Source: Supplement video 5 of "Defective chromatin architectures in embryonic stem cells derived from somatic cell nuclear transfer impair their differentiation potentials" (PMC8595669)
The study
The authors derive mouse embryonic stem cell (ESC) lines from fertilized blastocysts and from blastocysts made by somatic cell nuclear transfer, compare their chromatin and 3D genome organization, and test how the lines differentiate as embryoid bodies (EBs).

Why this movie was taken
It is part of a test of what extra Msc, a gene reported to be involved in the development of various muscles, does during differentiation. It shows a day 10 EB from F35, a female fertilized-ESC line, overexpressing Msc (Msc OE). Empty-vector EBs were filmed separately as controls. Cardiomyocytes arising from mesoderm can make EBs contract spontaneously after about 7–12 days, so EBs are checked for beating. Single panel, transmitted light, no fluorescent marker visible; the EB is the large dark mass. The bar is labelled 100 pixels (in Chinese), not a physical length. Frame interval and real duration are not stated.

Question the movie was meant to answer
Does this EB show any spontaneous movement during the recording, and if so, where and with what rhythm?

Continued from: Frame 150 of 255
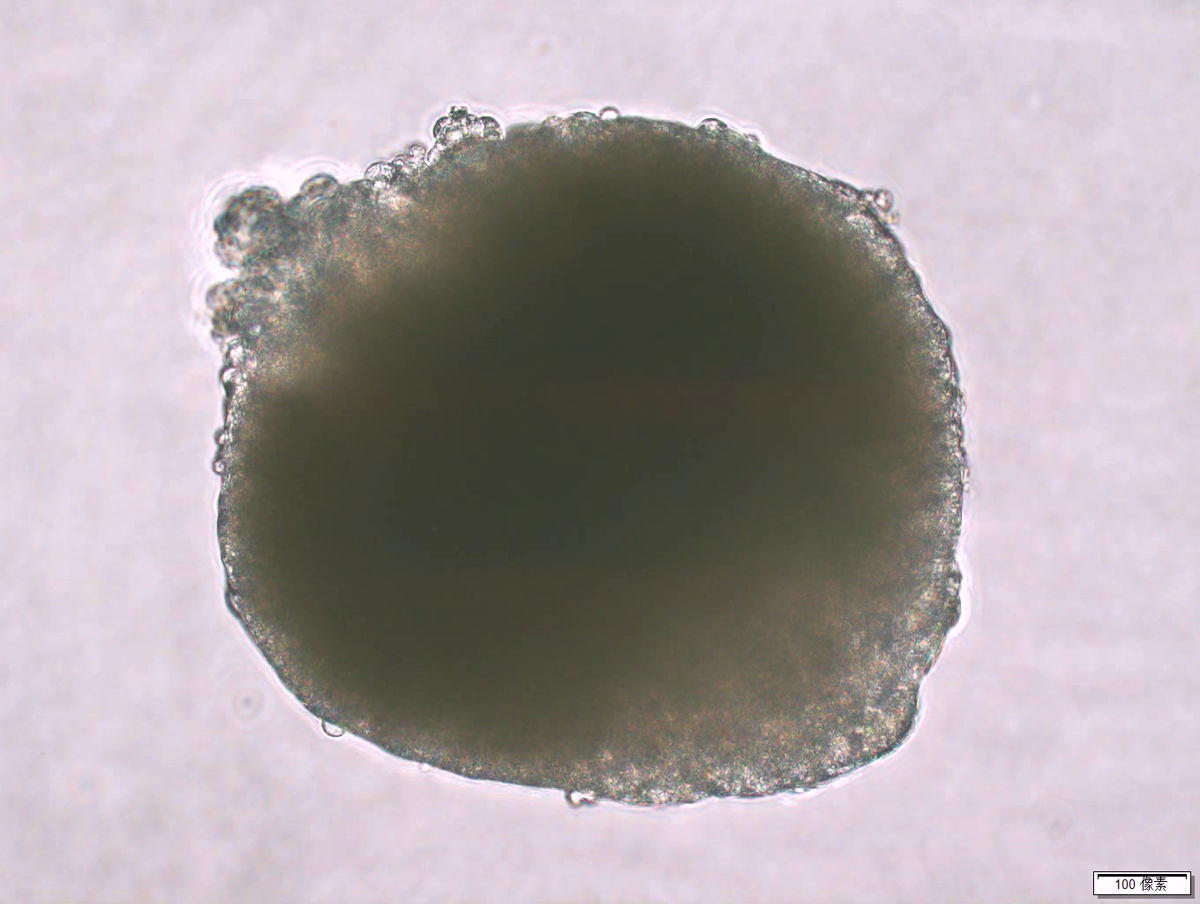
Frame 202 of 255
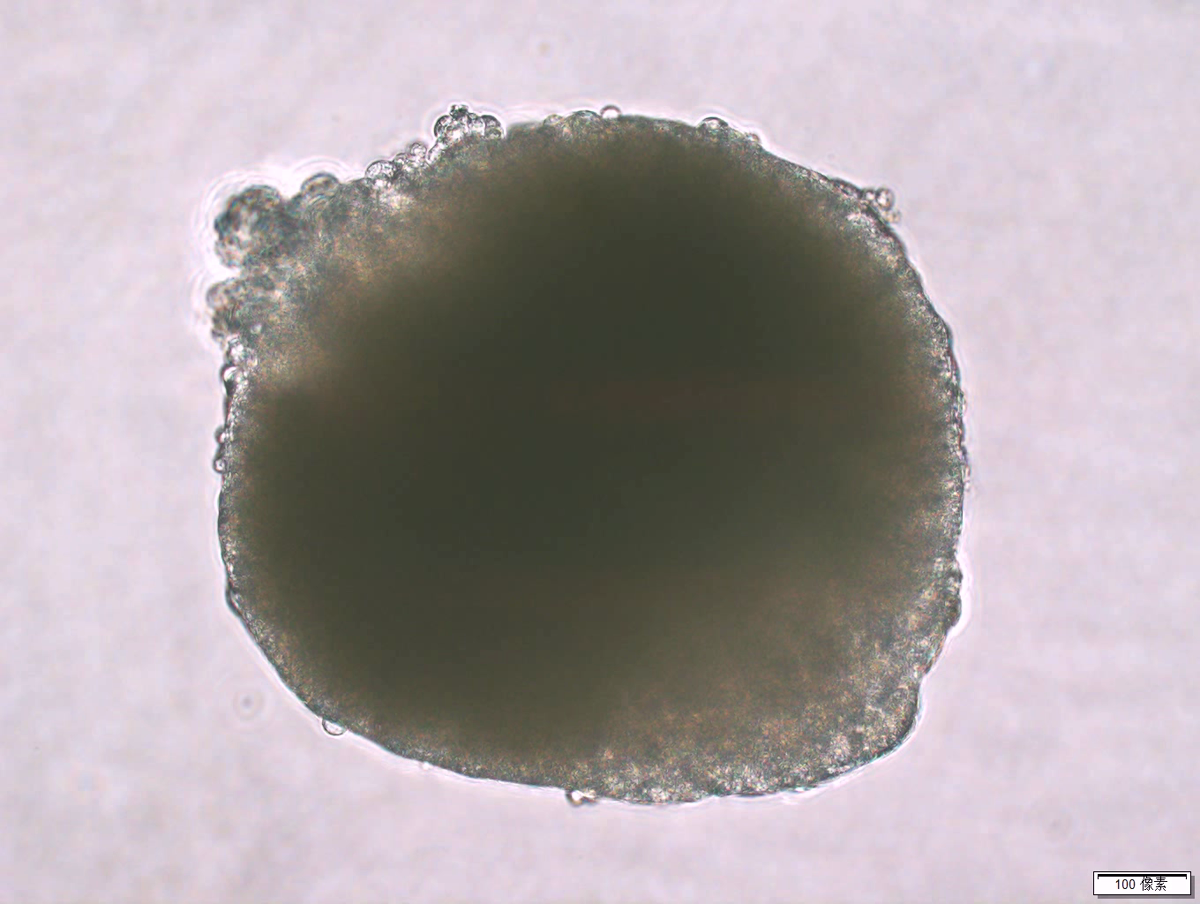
The embryoid body has begun to drift slowly as a whole, but it still produces no contraction that I can resolve. It stays almost in place from frame 150 until about frame 180. By frame 202 its entire margin has then moved the same way, away from the blister-like cell and toward the upper shoulder opposite that cell, by about 0.15% of the body's width. The paired round cells on the flank below the lobed shoulder, the blister-like cell and the small cluster at the edge of the translucent tissue travel together and keep their spacing. The displacement does not return within this interval, and the body does not shrink.

A beating patch would pull part of the rim inward and release it, whereas here opposite sides move in parallel. The aggregate is therefore probably being carried by the medium, settling or rolling slightly, although a shift of the dish cannot be fully excluded. Any cardiomyocytes present are probably silent, too immature, or too few or deeply buried to pull on this covering. The unchanged attachments show no net remodelling, and no site or rhythm of beating can be assigned.

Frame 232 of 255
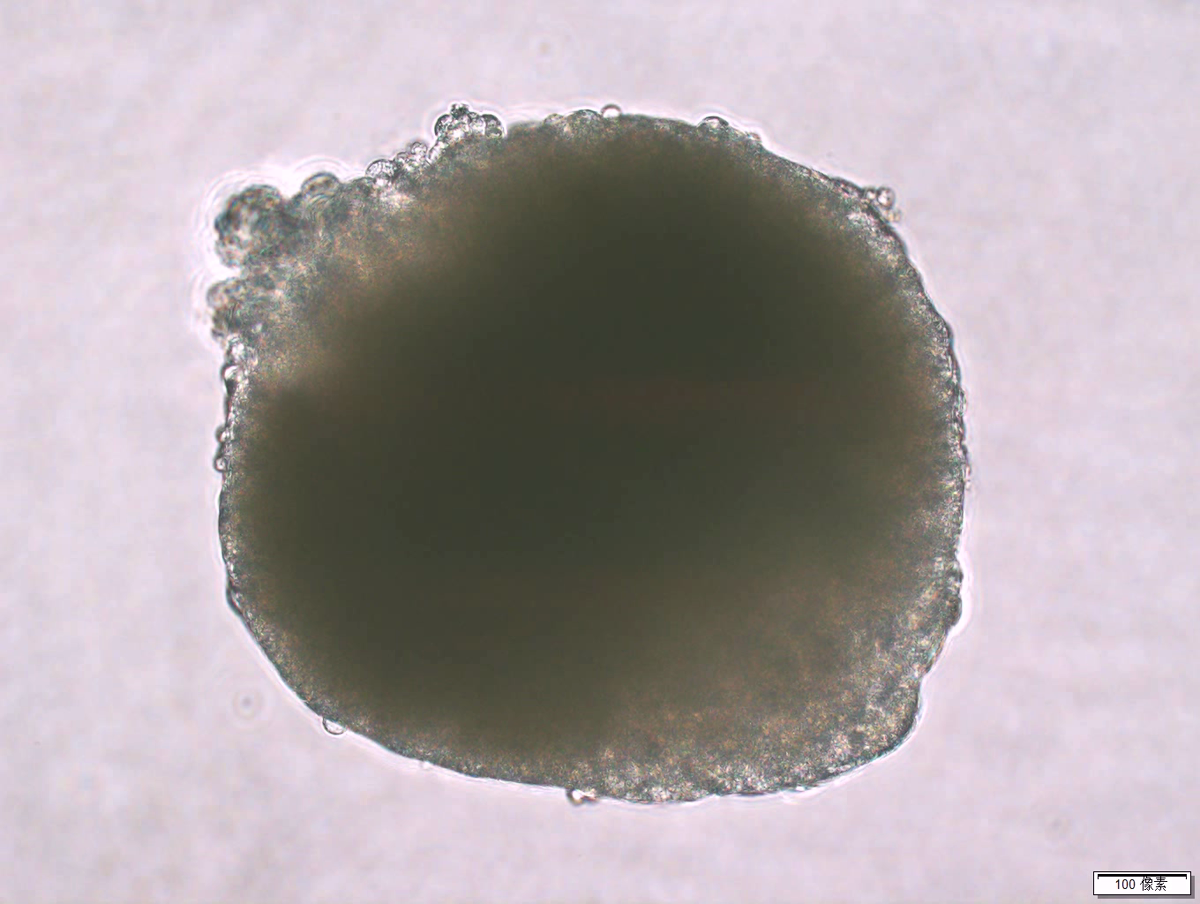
The embryoid body goes on drifting in the same direction until about frame 232, still with no resolvable beat and no net change in shape or size. It has moved nearly as far again since frame 202, so its displacement from the resting position is now close to 0.3% of its width. The flank below the lobed shoulder has moved farthest and the translucent tissue opposite the lobes least, which suggests a very slight turn or roll added to the drift. The blister-like cell, the bright attached cluster farther along the margin and the paired round cells keep their spacing, and the rim joining them neither dips nor recoils.

With little of the recording left, the best-supported reading is that no cardiomyocyte patch is regularly pulling on the visible outer tissue, while the aggregate itself is passively displaced. Weak shortening deep inside could still be missed. Extra Msc might have restrained cardiac differentiation or maturation, but that is a guess: many embryoid bodies never beat, so this needs comparison with empty-vector controls and cardiac markers.

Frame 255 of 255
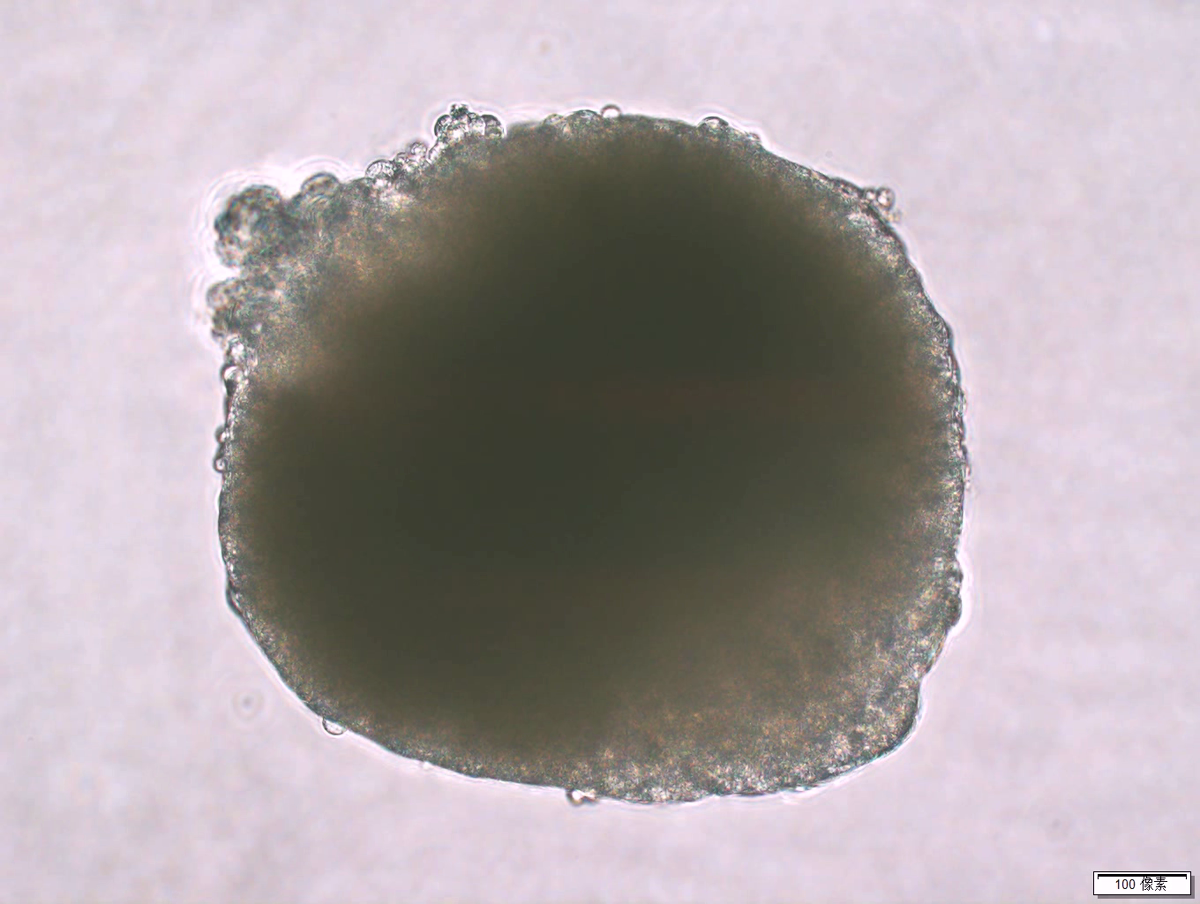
The embryoid body stops its slow drift soon after frame 232 and eases back by roughly a sixth of the distance, ending with the same shape and still with no contraction that I can resolve. From frame 232 to frame 255 the shoulder lobes, the paired round cells on the flank and the blister-like cell move back together, and the rim between them neither pulls in nor recoils. One slow partial reversal of the whole body is not a beat, and it fits passive rocking or a changing current better than muscle shortening.

The answer for this embryoid body is therefore no visible spontaneous contraction, and so no site or rhythm to assign. A regularly firing, well-coupled cardiomyocyte patch near the surface is unlikely. Cardiomyocytes that are silent, immature or buried deep in the opaque core would look the same as none at all. The result is compatible with extra Msc holding back cardiac differentiation or function, but one quiet embryoid body cannot show that. Beating frequency across many empty-vector and Msc embryoid bodies, with cardiac troponin staining and calcium imaging, would separate missing cardiomyocytes from inactive ones.

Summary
An embryoid body beats when differentiated cardiomyocytes depolarize spontaneously, calcium triggers sarcomere shortening, and gap junctions spread the impulse until a patch pulls on passive neighbours. This day 10 Msc-overexpressing embryoid body showed no such beat from frame 1 to frame 255. Its smooth rim, probably an epithelial covering, kept its form, as did the lobed shoulder, the thinner tissue opposite and the attached rounded cells.

The embryoid body holds its position almost exactly until about frame 180. It then drifts as a whole, reaching nearly 0.3% of its width at about frame 232, and eases back by roughly a sixth of that distance by frame 255. Opposite sides move in parallel and the body's size stays constant to about 0.01%, so passive drift with a very slight turn or roll is more likely than contraction. The opaque core hides which cell types formed. Without a frame interval, no event can be given in seconds.

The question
No spontaneous contraction is visible, so there is no site or rhythm to report. The only movement is the slow drift after about frame 180 and its partial return. Across all frames, no region of the margin is pulled aside and released by more than about 0.02% of the body's width. Brightness flickers every ten frames, but it does so in the cell-free medium too, so it is not a beat.

The separately filmed F35 empty-vector embryoid body, judged the same way, twitches about every ten frames, and the F40 empty-vector one about every seven or eight. The F40 Msc-overexpressing one shows no rhythm. If filming rates were similar, about 25 beats at the F35 control's pace should have fallen within this movie. The movie therefore answers the question clearly for the visible margin. Weak shortening in the core, or beats rarer than the recording is long, remain possible. One embryoid body per condition fits a suppressive effect of Msc but cannot establish it.

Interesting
First, the slow drift (about frames 180 to 232, then a partial return) is probably the free aggregate being carried by the medium, settling or rolling. A faint suspended particle beside it travels in a broadly similar direction through the movie, which supports a current, although the embryoid body starts moving much later. I am confident it is not a beat, but less sure that it is wholly passive, and a small shift of the dish is not fully excluded. Tracking surface cells against beads fixed to the dish, with and without blebbistatin, would separate rigid motion from tissue tension.

Second, the rounded lobes and loose cells are concentrated at one shoulder, while most of the rim is smooth. The covering may be incomplete there, with tissue budding or dying cells being extruded. I have low confidence in choosing between these. Laminin, GATA4 and cleaved caspase-3 staining, with longer filming, would help.

Third, light passes more readily through the tissue opposite the lobes than through the core. It could be thinner, looser or beginning to form a cavity. The optical asymmetry is clear, its cause is not. Serial sections or cleared-tissue imaging with germ-layer markers would test whether it reflects regional differentiation, and empty-vector embryoid bodies would show whether it is related to Msc.

